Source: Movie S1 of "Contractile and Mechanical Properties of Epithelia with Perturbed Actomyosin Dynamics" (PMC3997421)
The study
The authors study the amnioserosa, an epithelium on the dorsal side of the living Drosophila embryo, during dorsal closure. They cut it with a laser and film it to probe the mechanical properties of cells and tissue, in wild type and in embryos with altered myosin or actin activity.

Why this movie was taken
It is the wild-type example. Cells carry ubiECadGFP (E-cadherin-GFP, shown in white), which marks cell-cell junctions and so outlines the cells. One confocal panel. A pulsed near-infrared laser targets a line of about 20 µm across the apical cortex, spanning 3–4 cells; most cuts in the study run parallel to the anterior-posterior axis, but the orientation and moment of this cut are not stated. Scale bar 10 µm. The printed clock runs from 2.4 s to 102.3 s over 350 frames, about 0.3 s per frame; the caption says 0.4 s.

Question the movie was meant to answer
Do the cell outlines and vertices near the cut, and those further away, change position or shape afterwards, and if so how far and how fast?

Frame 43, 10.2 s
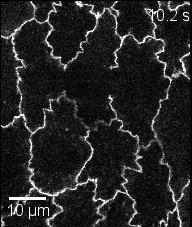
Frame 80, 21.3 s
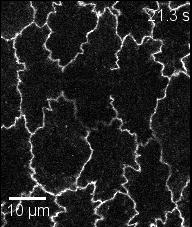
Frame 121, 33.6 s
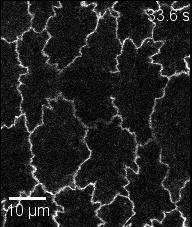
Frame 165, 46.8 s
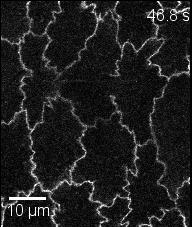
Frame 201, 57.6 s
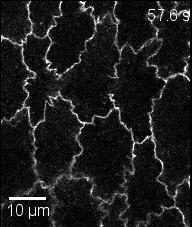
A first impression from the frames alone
The left gap settles into an open neck between two rounded margins, as if the two wounded cells had become continuous. Seen: before the cut the left junction joins a pointed tip of the cell above to a peak of the cell below. Afterwards no border crosses that site. From about frame 260 the tip above rounds off and the peak below becomes a blurred arch. The margins then stay nearly 3 µm apart while surrounding borders keep converging. Established: laser wounds in other Drosophila epithelia can produce fused, syncytial cells. Inference: the severed membranes may have joined around their rim, so the left and central cells share cytoplasm and there is no junction to rebuild. The rounding would then report loss of the junction's pull on both vertices. Simpler alternatives are an intact membrane whose E-cadherin was ablated or bleached, or a junction that left the focal plane.

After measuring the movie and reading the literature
One laser-cut cell border stays open
After a laser cut in one living fly embryo, one of two severed cell borders had not reappeared after 100 seconds and the facing edges of its neighbours grew blunt, while the other border partly re-formed; the film cannot show whether the two wounded cells merged.

No test of membrane or cytoplasmic continuity can be run on this film, so fusion stays untested. What is seen is one of two cut borders, in one wild-type embryo.

A single laser line severed two borders of one central amnioserosa cell. The left border had joined the tip of the intact cell above to the peak of the intact cell below. It is gone by frame 16 and no line crosses the site by frame 350. The gap opens to 5.1 µm, narrows, and stops at 2.4-2.7 µm from about frame 205. The lower margin broadens from 2.2 to 5.9 µm, starting before frame 260; the upper tip blunts only after about frame 315, from 2.7 to 3.5 µm. The crown blurs to twice the line width of other borders and partly sharpens again at the end, so tilt or focus contributes.

The sister border opens wider (6.8 µm), closes to 1.4 µm, and regains a ridge at 0.39 of border brightness, against diffuse haze at about 0.12 on the left. This contrast has limits. The left site led until about frame 205 and then lost signal, and by a second index it reached half its own pre-cut value before falling to a quarter. The right border is itself unfinished, so 100 s is too early to call the left loss permanent.

Bleaching alone is unlikely: the ends recoiled, and the paper's FRAP in unwounded cells predicts much more recovery. In other movies, 5 of 5 small gaps in S2 and S3 largely refill within about a minute, one with an unreliable late reading; 2 of 2 in S4 stay open with sharp ends, in the genotype with the lowest E-cadherin mobility. A missing E-cadherin line therefore does not show fused cells. Blunting occurs at 0 of those 7 sites.

Fusion after laser wounding is known in the fly pupa (PMC13597085), proved there by mixing cytoplasm. Here delayed repair of a destroyed border is likelier (0.60), then a border hidden by tilt or depth (0.25), then fusion (0.10). These are judgements, not measurements.

The source paper shows both missing borders at 15 s in evidently the same embryo and sets later times aside as wound healing. What remains new is the unequal late outcome of two borders cut together, at one site. A membrane marker, dye exchange and 10-30 min of depth stacks would settle it.

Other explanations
(1) Fusion of left and central cells through the cut edge, about 0.10. Seen for: no ridge at the left while one forms at the right; blunted margins. Against: 0 direct tests; haze rather than an empty gap; in PMC13597085 membrane fusion precedes border breakdown and borders were not cut directly; S4 keeps 2 of 2 gaps open with sharp ends, so a missing E-cadherin line is not evidence of fusion. (2) Border present but tilted, folded or out of plane, about 0.25. For: haze from about frame 100, crown locally blurred to about twice other borders, haze splitting in two. Against: haze weakens rather than condenses; tip flanks stay sharp; crown line width recovers to 0.81 µm at the end. (3) Border intact, only bleached, about 0.05. Against: Fig. 6 read by eye (mobile fraction about 0.84, half-time about 35 s) predicts about 0.7 refill by 100 s against 0.12; the ends recoiled. Limit: the FRAP spot (radius 0.52 µm, unwounded cells) is smaller than the roughly 3 µm lost stretch, so E-cadherin destroyed on intact membrane is not excluded. (4) Display, drift or focus artefact for the whole effect: not supported, since the gap predates the frame-201 jump and other borders stay sharp, but local focus is not excluded.

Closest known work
PMC13597085 (opened at passages) is nearest: laser wounds in the pupal notum; GFP mixes by 2 min, borders break down later and two cells round into one. Same: fly epithelium, lost border with rounding. Differs: pupal tissue, borders not cut directly, tens of minutes, fusion proved by mixing. PMC3997421 (source, opened): cut border absent at 15 s, later healing mentioned but not analysed. PMC3174941 (opened at passages): amnioserosa hole-drilling recoil, first seconds. PMC7860123 (abstract only): wound-induced syncytium in adult epithelium. PMC3515590 (abstract only): near-infrared laser fusion of mouse oocytes and blastomeres. Left as new: only the description, at one site, of unequal late outcome of two borders cut by one line. No paper on fusion of cut amnioserosa cells was found in 10 searches.

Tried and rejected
Looked for a faint line across the left gap in block averages and x-profiles: only haze; the same profile finds the original left border and the re-forming right one. Line widths as a focus test: blur is confined to the crown. The a check index uses fixed windows: drift spoils late values of S3 site a and the main 'uncut' control (0.85 falling to 0.09-0.34), and its plot failed to save; S2-S4 were checked by eye. S2 changes focus (nuclei visible at frames 111-125), which may inflate its refill. A faint horizontal line near y=80 up to frame 200 is treated as a display or codec trace, not tested. Comparing recovery across genotypes was set aside: one movie per genotype.

